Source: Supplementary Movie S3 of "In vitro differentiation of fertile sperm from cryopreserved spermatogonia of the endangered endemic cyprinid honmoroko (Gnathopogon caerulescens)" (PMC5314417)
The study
The authors dissociate testes of honmoroko (Gnathopogon caerulescens), a small fish endemic to Lake Biwa, Japan, from adults and juveniles, freeze some of the cells, and test how the germ cells behave in adherent or suspension culture with growth factors and hormones.

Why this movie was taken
It follows one adherent culture over many days. Mixed testicular cells (germ and somatic) from a non-spawning (September) adult were vitrified, thawed and plated at very low density (about 1,000 cells) in a gelatin-coated 35-mm dish at 18 °C. Single panel, greyscale transmitted light on an inverted microscope; no fluorescent marker. Images were taken every 100 s and every third one was used (about 5 min per time-lapse frame, 12,000 times real speed). The printed clock gives days and hours, from 04d 00h to 18d 06h. Scale bar 100 µm. Cell-stage labels and white arrows were added by the authors.

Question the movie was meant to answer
What do thawed testicular cells do over two weeks in adherent culture, in movement, number, arrangement and form?

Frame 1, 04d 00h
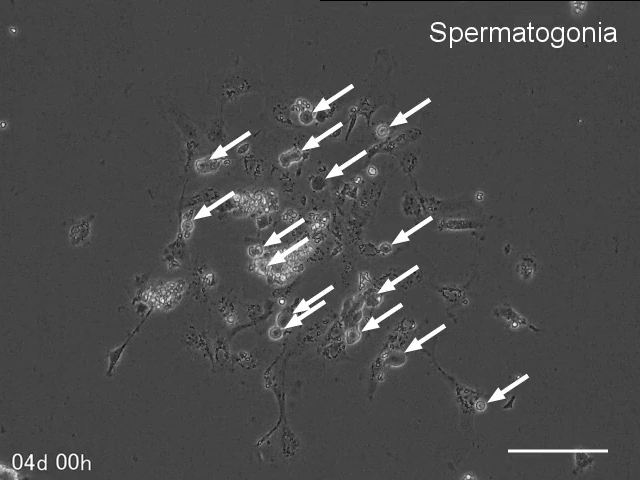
This culture puts a dismantled fish testis back on a flat surface and asks what its cells do without their native architecture. In fish testes generally, Sertoli cells wrap each germ-cell clone in a cyst, where spermatogonia renew themselves or divide synchronously, linked by cytoplasmic bridges, before entering meiosis and becoming sperm. A non-spawning adult should be rich in spermatogonia, so the movie tests whether vitrified and thawed ones can still move, proliferate, associate with somatic cells and perhaps differentiate.

Four days into the clock, the surviving cells have settled as a loose colony on the gelatin. Somatic cells have attached and spread as thin, granular sheets, and some at the margin extend processes roughly 50–100 µm long, so their adhesion and cytoskeleton withstood freezing. The authors mark about fifteen spermatogonia, mostly rounded, smooth-edged and about 15 µm across; many sit on or beside somatic cells, which probably give them anchorage and signals. A few are elongated or lobed, suggesting active shape change, though one frame cannot show movement. Dense clumps of small refractile bodies, each around 5 µm, could be smaller germ cells, dying cells or vesicle-filled somatic cells; without a marker, their identity stays open. No cyst-like clone is evident yet.

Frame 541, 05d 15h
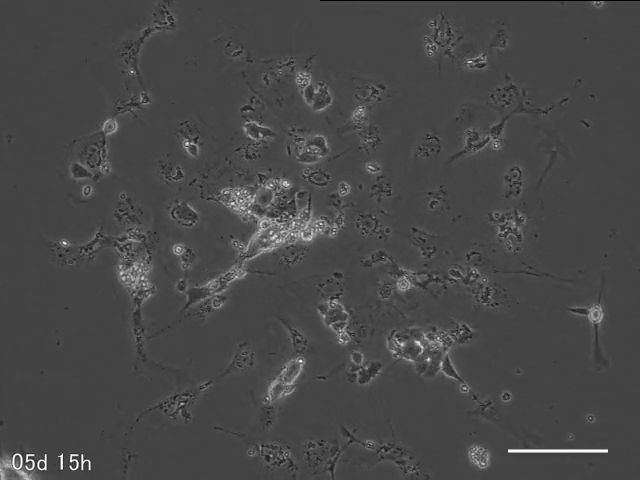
The culture is loosening from a compact colony into a migrating population, while its smooth cells begin to assemble. Over about 39 hours the somatic cells crawl outward, stretching into spindles, the longest about 140 µm, and leaving open gelatin between neighbours. Individual cells repeatedly elongate, contract and change position, which fits actin-driven crawling on integrin-type adhesions.

Smooth, rounded cells resembling the marked spermatogonia persist, and some become bilobed, bent or elongated within hours before looking compact again. That confirms the shape change suspected earlier; it could be amoeboid movement or tugging by attached somatic cells. Others act as a group. Below the centre, beside two marked cells, smooth cells draw into a lobed body by 04d 08h, spread into a forked strand over 100 µm long around 05d 00h, contract again by 05d 07h and then join a granular neighbour. Cell–cell adhesion and contractility therefore already work between thawed cells, although I cannot tell how many members are spermatogonia.

The refractile clumps stay near their starting places but deform. The two central ones are pressed together, one drawn along a spread cell with a long tail, so somatic cells probably carry them, or have engulfed the material. More cells occupy the field, but immigration could explain this as well as division, and no division is clearly resolved.

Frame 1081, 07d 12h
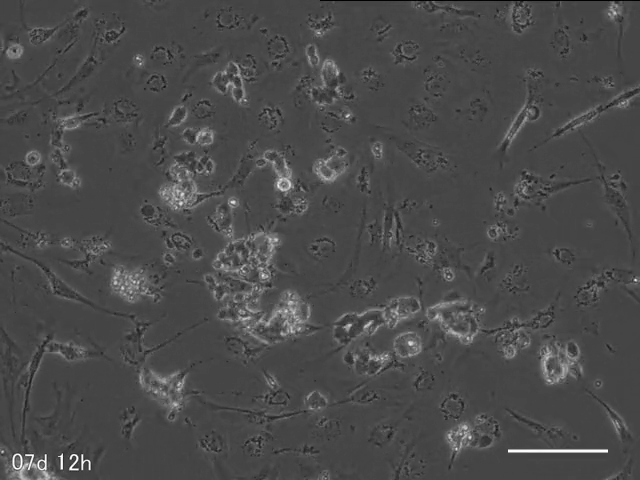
The culture is now doing two things at once: flat somatic cells keep spreading across the gelatin while more of the thicker cells gather into mobile groups. By day 7, flat cells with granules ringing a clear nucleus are scattered over the whole field, with bare gelatin still between them, and long, fibroblast-like spindles have appeared near its edges. Proliferation and immigration could both contribute; I still cannot resolve a division. One spread cell retracts its processes into a bright sphere within about an hour near 07d 08h but stays single and round until 07d 12h, so it is more likely detaching or dying than dividing.

The two central refractile masses, distinct since day 4 but pressed together at 05d 15h, part again. The lower one opens into a bent strand with small, smooth cells, straightens within hours, and itself divides by about 07d 03h into a smooth-celled group and a refractile piece. By 07d 12h these meet again as an aggregate well over 100 µm long. The refractile bodies travel together through these changes, favouring cargo inside motile somatic cells, perhaps Sertoli-like phagocytes, over independent germ cells.

Compact cells also form shorter chains and clusters, which repeatedly break up and regroup. Dynamic cell–cell adhesion, probably cadherin-based, would explain this. Some members may be spermatogonia, but a growing clone or rebuilt cyst is not established.

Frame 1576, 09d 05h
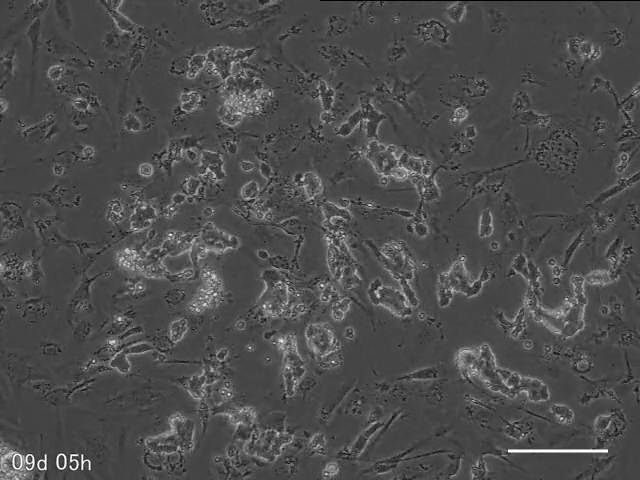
The thicker cells are now assembling into larger, mobile aggregates, and self-adhesion appears to be competing with spreading on gelatin. Small groups join into branching strands during day 8; by 09d 05h these have broken up and regrouped as separate lobed or sausage-shaped aggregates, some about 100 µm long. Their smooth outer margins suggest cells held together by cadherin-type junctions and cortical tension, while neighbours' traction pulls them apart. Flat somatic cells beneath and between them probably serve as substrate.

Three refractile masses stay coherent. The upper one travels more than 100 µm in about 14 hours up to 09d 05h, reaching another cell group, while the left one makes little net progress. This strengthens the idea of motile cells carrying granular cargo, though tight clumps of cells remain possible.

More compact cells are present, so proliferation is likely, but immigration and rounding-up could contribute. Single rounded cells persist. Spermatogonia may lie within the aggregates, but no Sertoli-enclosed cyst is identifiable, so this is reaggregation rather than proven testis rebuilding.

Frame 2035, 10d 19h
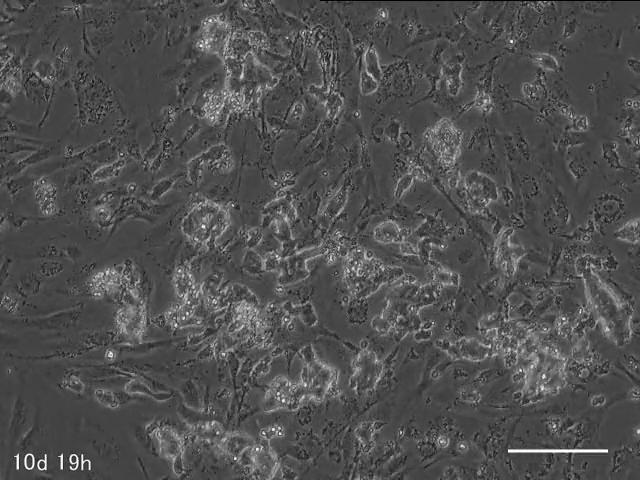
The aggregates are fusing into larger, probably multilayered masses, so cell–cell adhesion is gaining on spreading, though the structures stay fluid. On the right, the sausage-shaped and U-shaped groups link into a branching chain by about 10d 00h, then contract into a thick mass roughly 100 µm across by 10d 13h. At centre-left, refractile masses and smooth-edged groups join into a broad band near 10d 06h, which splits again within hours.

Small refractile bodies now also fill aggregates that had few before, including the right-hand mass. That weakens my earlier preference for fixed cargo carried by motile somatic cells. Their spread could reflect germ cells dividing into smaller progeny, which would suit spermatogenic progression, but dying cells, phagocytosed debris or mixing with older clumps could look the same.

Spindle-shaped somatic cells align in loose bundles between aggregates, leaving less bare gelatin. Overall cell mass has risen, making proliferation more likely, although no division or enclosed cyst is resolved.

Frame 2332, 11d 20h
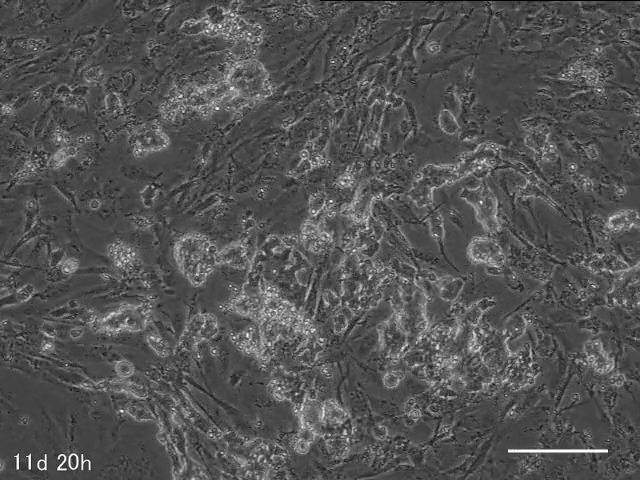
The culture is organising on two levels: somatic cells are aligning into a tensioned layer while the aggregates above continue to fuse, flatten and split. Spindle cells now run in parallel streams, and from about 11d 08h those at the lower left form a smooth, curved border around nearly open substrate. Contact guidance and actomyosin tension shared along the edge would explain this, as in fibroblast sheets.

The thick right-hand mass does not stay compact. It loosens into an arc by 11d 04h, then joins neighbouring groups in a lobed field about 160 µm wide. The centre-left masses separate around 11d 12h and re-fuse by 11d 20h, so adhesion still yields to traction.

One isolated cluster, about 45 µm across, rounds up near 11d 08h, respreads, then looks packed with small refractile bodies within about four hours. That seems too fast for repeated divisions at 18 °C, weakening my germ-cell-progeny reading there; vesicles or rearranged contents, or a focus shift, fit better. No cyst is resolved.

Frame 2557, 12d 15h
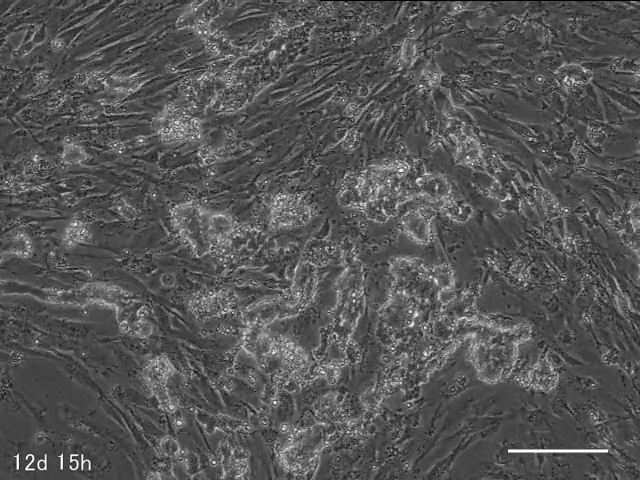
The somatic layer is becoming a patterned, contractile sheet, and it now appears to shape the aggregates lying on it. Spindle cells pack into denser, more closely parallel streams, and from about 12d 02h those at the upper right converge on one small focus, staying fanned around it through 12d 15h. Contact guidance plus pulling through cell–cell adhesions probably produces this, as in crowded fibroblast cultures.

The upper-left aggregate lengthens along the local spindle direction by 12d 08h, then largely thins out, leaving a compact refractile mass. The left-hand group becomes a cord over 100 µm long, also parallel to its neighbours; traction or guided crawling could explain both. Away from the densest streams, the right-hand groups form an arched band by 12d 12h and contract into a lobed mass about 130 µm wide.

The curved lower-left border persists through the interval, with spindles still lying along it and only scattered cells on the open substrate beyond. Its lasting more than a day supports tension shared along the edge. Refractile bodies fill most aggregates, but germ-cell identity, division and cysts remain unresolved.

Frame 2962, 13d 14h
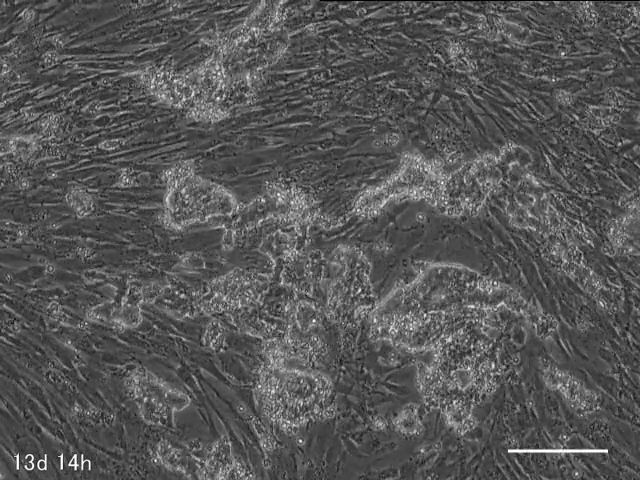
The culture has now reached a stage the authors call spermatocytes: at 13d 05h they outline nearly every granular aggregate under that label. This revises my early preference for debris-laden somatic cells: the crowded small bodies are probably largely germ cells, entering or passing through meiosis as clones. In fish testes, spermatogonia divide synchronously into smaller, bridge-linked cells before meiosis, which suits this texture. The label rests here on form alone; I cannot see meiotic chromosomes, and somatic cells may be mixed in.

The aggregates also consolidate. The right-hand groups merge by 13d 05h into a rounded mass about 130 by 160 µm, loosen by 13d 09h, then form a broader, lobed mass with a smooth, arched upper edge. The upper-left aggregate, which had thinned, regathers into a thick band, so that thinning was reversible.

Spindle-shaped somatic cells close most remaining gaps as denser, curving streams. The open substrate behind the lower-left border fills mainly between 12d 15h and 13d 01h, so the edge that had held for more than a day gives way to spreading or dividing cells. The aggregates' mobility suggests that contractile somatic cells move them, rather than spermatocytes crawling alone.

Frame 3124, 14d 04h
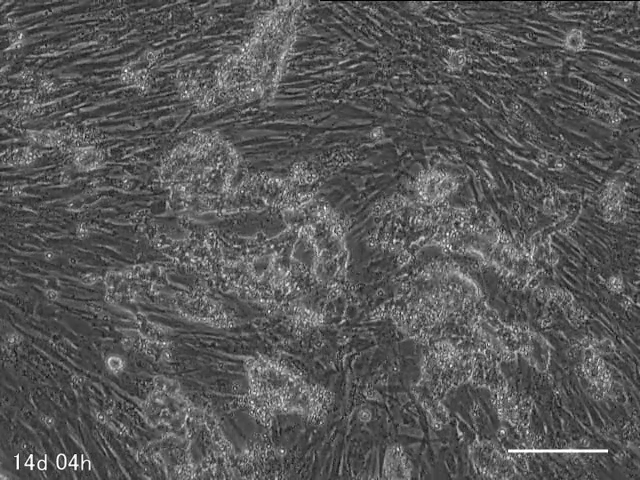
The spermatocyte-labelled aggregates keep exchanging shape and neighbours, behaving like soft tissue in which cohesion and spreading alternate. The large right-hand mass draws up into a smooth-edged dome by 13d 19h, probably through cortical actomyosin tension, then relaxes into a flatter, looser field. The band above straightens by 13d 21h, and its end curls into a rounded lobe about 40 µm across by 14d 02h. Mainly after 14d 00h, the band closes on the nearly stationary dome and meets it by 14d 04h.

Spindle-shaped somatic cells cross the open crescent between band and dome before contact, so their traction may have helped draw the two together; the band's own spreading is an alternative. The left aggregate meanwhile rounds into a dome about 80 µm wide.

This repeated remodelling argues against stable, Sertoli-walled cysts. Small refractile bodies remain abundant, but I see no flagella or clear divisions, so progression beyond the labelled spermatocyte stage is not shown.

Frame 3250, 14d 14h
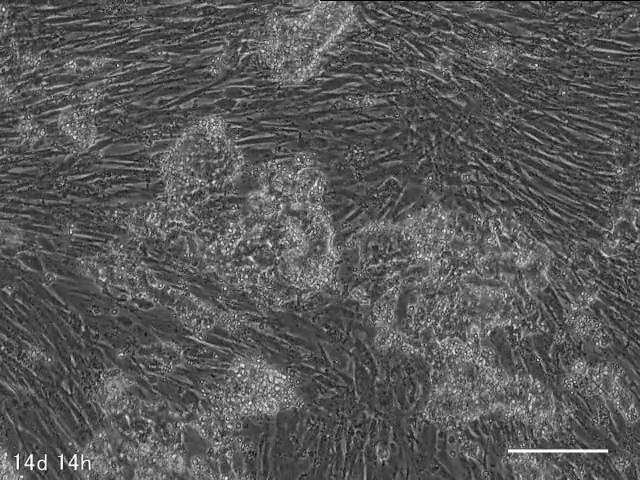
The spermatocyte-labelled band and dome on the right now merge, and spreading wins over rounding. Their shared border blurs by 14d 06h, and a cleft exposing flat somatic cells opens on the outer flank by 14d 08h. The upper part domes briefly around 14d 11h, then relaxes into a field about 200 µm across. Cohesion evidently survives the tearing, probably through remodelling cell–cell junctions while traction pulls on the margins.

The central aggregate keeps a crescent around a clear opening until about 14d 11h, then closes it into a thick lobe by 14d 14h, suggesting contraction or cell infilling. This transient opening is not good evidence for a cyst lumen. The uppermost aggregate retracts its trailing end and shifts about 50 µm along the somatic streams, mostly after 14d 09h, which fits guided or traction-driven movement.

Refractile bodies remain abundant, but shape changes this fast reflect rearrangement more than growth; I see no flagella or resolved division.

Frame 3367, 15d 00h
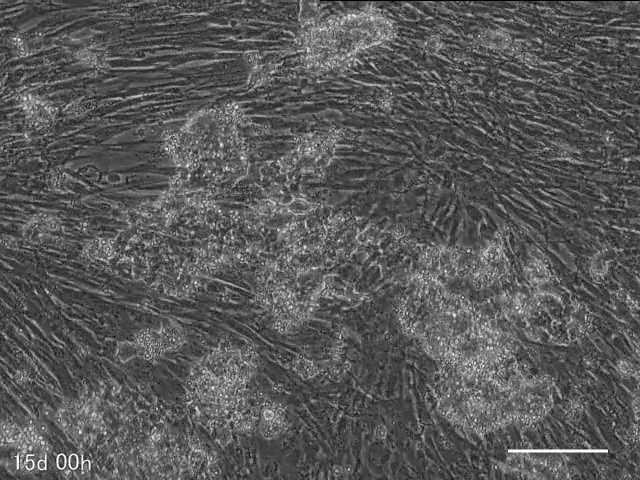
The two largest spermatocyte-labelled aggregates now move in opposite directions: the right-hand one condenses while the central one spreads. The right-hand field loosens until about 14d 18h, with gaps exposing flat somatic cells. By 14d 20h it has drawn together into a denser column, about 150 by 190 µm at 15d 00h. The central aggregate keeps a smooth, domed edge until 14d 18h, then flattens within about two hours into an irregular sheet continuous with its left-hand neighbour. Contractility and adhesion therefore seem to be balanced locally within each aggregate, rather than set by a culture-wide signal.

As the right-hand mass withdraws its upper edge, the spindle cells beside it curve into a swirl around 14d 21h, then fan out from that edge by 15d 00h. They probably realign along its pull, though they could be pulling it themselves. From 14d 22h, a web of outlined, less granular cells bridges the two aggregates; these may be somatic.

Rearrangement explains these changes without growth; no flagella or divisions are resolved.

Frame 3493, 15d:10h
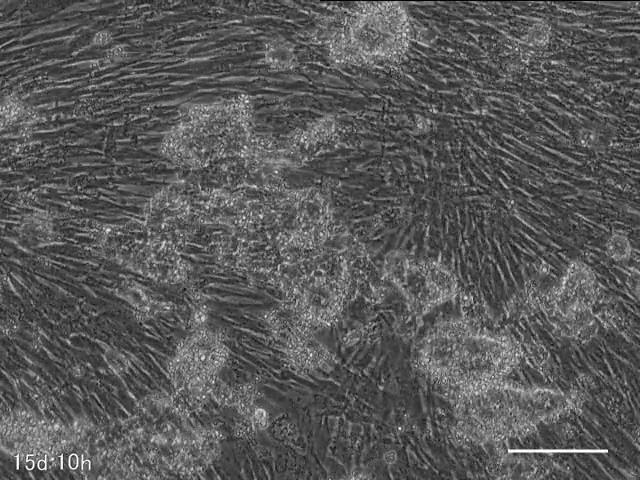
The right-hand spermatocyte-labelled mass now breaks up, so its condensation by 15d 00h was only a temporary phase. A cleft opens along its outer flank by 15d 02h, and by 15d 04h two smaller clusters have parted from the main body. The outer one rounds to about 60 µm by 15d 06h, then respreads into lobes by 15d 09h. The main body itself pinches into an upper dome, about 100 µm wide, and a wedge-shaped lower part. Traction probably pulls weak junctions apart, after which cortical tension rounds the fragments.

Spindle-shaped somatic cells are visible in the first cleft within two hours, suggesting that they already lay beneath the mass, though rapid crawling could contribute. Their fan then extends into the vacated space. The central aggregate stays spread, while the uppermost one shortens from a band into a rounder cluster.

The paler centres of some domes probably reflect thickness and focus, so they are poor evidence for cyst lumens. No flagella or divisions are resolved.

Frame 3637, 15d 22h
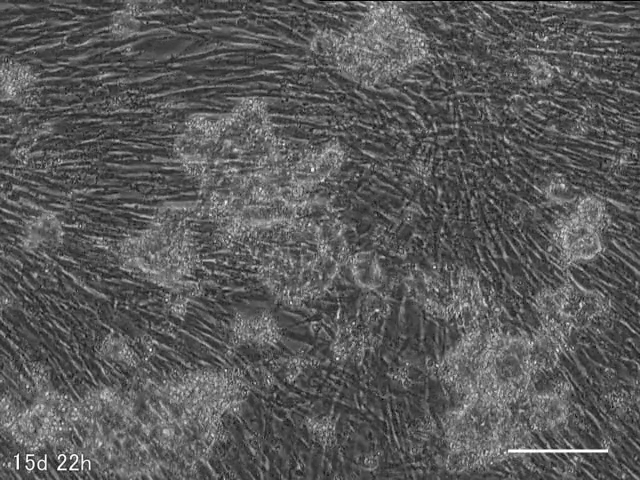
The spermatocyte-labelled aggregates exchange members: the central sheet sheds pieces while other groups fuse. A small cluster parts from the sheet's lower end by 15d 13h and stays intact, about 45 µm across. Its left-hand part separates more slowly, becoming a distinct lobe about 80 µm wide by 15d 21h, while the rest joins the group above. Spindle-shaped somatic cells show throughout the widening gap, so they probably supply traction along their long axis. The lower-left dome meanwhile flattens into the large neighbouring aggregate.

The right-hand breakup was also partly reversible. Its dome and wedge rejoin by 15d 13h, loosen into lobes, then draw together again by 15d 22h. The outer cluster does not rejoin the main mass: it rounds up between about 15d 17h and 15d 20h, then fuses with a smaller rounded cluster beside it by 15d 22h. Rounding by cortical tension and adhesion therefore does not prevent fusion when two clusters touch.

The fan of spindle cells now shows crossed orientations, probably from overlapping layers. No flagella or divisions are resolved.

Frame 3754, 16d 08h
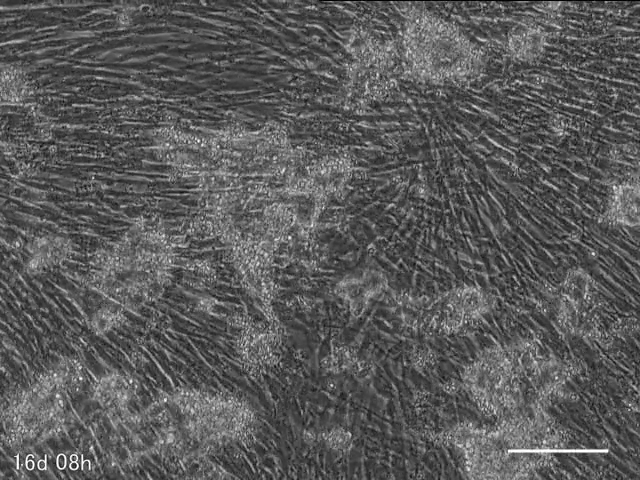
Fusion and separation of the spermatocyte-labelled aggregates remain reversible, while the somatic layer beneath becomes more ordered. The left lobe bridges back to the central sheet by 16d 02h, then parts again by 16d 04h. From about 16d 05h the sheet draws into a tapering strand that reaches the cluster it shed earlier, linking them by a narrow neck at 16d 08h. Cells probably crawl or are pulled along while retaining or re-forming junctions.

The right-hand mass loses its upper arm as a separate group about 75 µm long, and its remainder narrows between two lobes. The outer rounded cluster travels about 50 µm, largely across its neighbouring spindle cells, so somatic alignment does not dictate every path.

The crossed spindles of 15d 22h now form a clearer fan converging below the uppermost aggregate, which has shifted about 60 µm toward that side. Its traction may focus them, though crowding alone could realign them. No flagella or divisions are resolved.

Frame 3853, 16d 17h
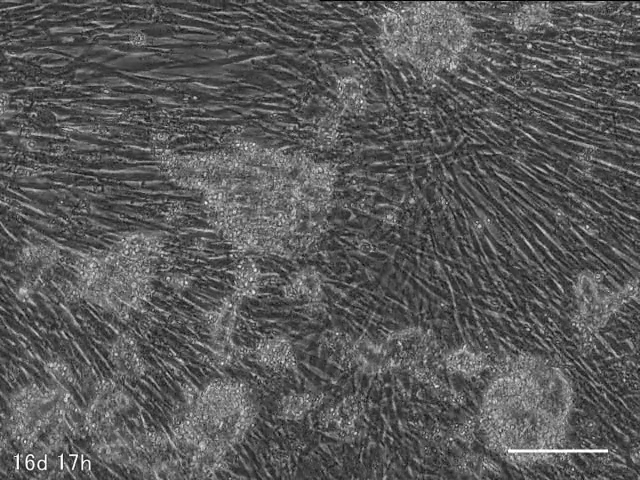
The largest spermatocyte-labelled aggregates now condense, with cohesion overcoming spreading in several places within the same few hours. The central sheet gathers into a dense wedge about 170 µm wide, mostly by 16d 14h. The lower-right mass, lobed until about 16d 12h, rounds into a dome about 90 µm across by 16d 16h, and the uppermost aggregate rounds similarly after its side arm separates near 16d 12h. This partial synchrony weakens my case for purely local control, although a loose band beside the lower-right dome stays spread.

Condensation also leaves pieces behind. The neck to the earlier shed cluster breaks by 16d 10h, and by 16d 14h the sheet has parted from a granular strand and a small cluster. Contracting cores probably tear weak junctions where peripheral cells remain anchored to the somatic layer.

The spindle fan persists as the uppermost aggregate retracts, so its alignment no longer seems to require close contact. No flagella or divisions are resolved.

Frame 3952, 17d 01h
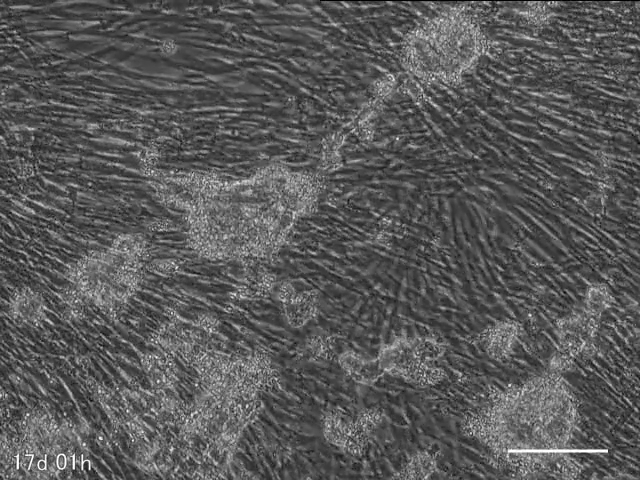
The spermatocyte-labelled aggregates fall out of step again, supporting local control over the shared signal I considered at 16d 17h. The lower-left dome flattens from about 16d 20h into a loose field some 200 µm across, taking in neighbouring pieces. The central and uppermost aggregates stay compact, and the lower-right dome slumps only after about 16d 22h.

Thin cellular strands now link the masses. The separated side arm lengthens from 16d 20h into a chain over 100 µm long, nearly spanning the gap between the uppermost and central aggregates. At lower right, the outer cluster that had stayed apart since day 15 draws out toward the dome and joins it as a strand by 17d 00h, while the loose band on the dome's other side stays separate. The dome slumps as this strand reaches it, so the two may be pulling on each other. Cells probably crawl or are pulled while keeping their junctions; the central mass's concave upper edge between two tapering corners suggests tension between anchored points.

The shed strand below breaks up, and its upper piece joins the small cluster near 16d 22h before largely parting again. The spindle fan persists, though its upper part now shows more crosswise cells. No flagella or divisions are resolved.

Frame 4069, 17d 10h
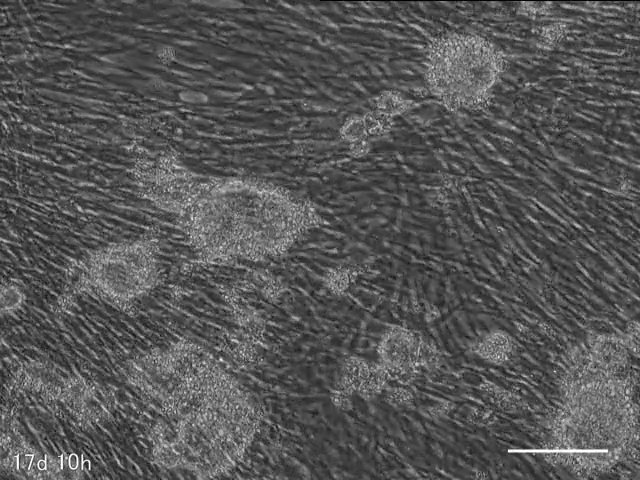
The spermatocyte-labelled aggregates now mostly favour cohesion, drawing bridges and loose fields back into compact masses. The chain between the uppermost and central aggregates pulls away from the central side by about 17d 02h and shortens to about 90 µm of beaded clusters. The central mass fills its concave upper edge, becoming convex by about 17d 06h. Its tapered tip persists after the chain withdraws, suggesting anchorage to the somatic layer rather than a pull from the chain.

The lower-left field gathers into a thick mass about 120 by 140 µm. At lower right, the strand formed by the former outer cluster breaks into lobes by 17d 04h, reconnects by 17d 06h, and then fuses with the dome into a broad column displaced over 50 µm. Nearby small clusters hardly shift, so it genuinely moves, probably through somatic traction or coordinated crawling.

Curved and crosswise spindles now interrupt the fan. Neighbouring spindles stay as closely parallel as before, so the fan is being redirected into other streams rather than dissolving. Paler, rim-edged domes recur but do not establish cysts; no flagella or divisions are resolved.

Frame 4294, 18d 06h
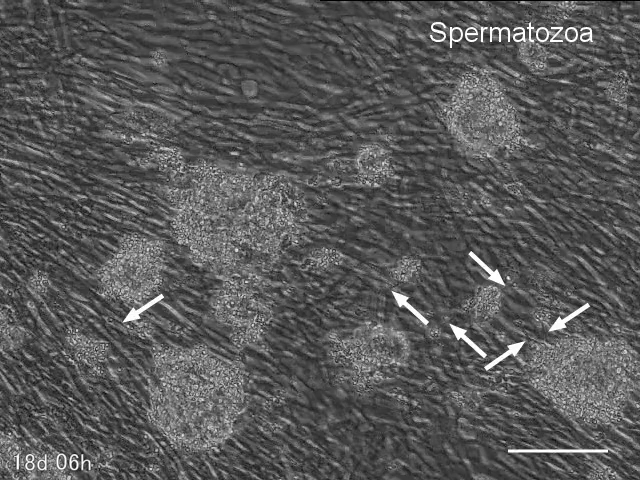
The culture ends at a stage the authors call spermatozoa, implying that some germ cells have completed meiosis and spermiogenesis about five days after the spermatocyte label. Their six arrows mark spots outside the main aggregates, as expected if finished sperm detach. At one tip, beside a small cluster, I can make out a bright body a few micrometres wide, consistent with a cyprinid sperm head; at the others I cannot separate a cell from the somatic layer. That body stays within about 10 µm of the same place for the last three hours, so it is attached or not swimming, as unactivated sperm would be, but so would a fragment or another small cell. No flagellum or meiotic division is resolved, and frames minutes apart could not show swimming strokes, so sperm identity rests on the authors' label. Carry-over from the original testis remains an alternative.

The aggregates keep exchanging material. The lower-left mass pinches into a lobe and a dome by 17d 20h, and by 18d 06h the detached lobe abuts the central mass, while the dome rounds to about 95 µm. The chain condenses into a compact cluster. Spindle-shaped somatic cells remain a nearly continuous sheet, so any differentiation occurred without a visible cyst architecture.

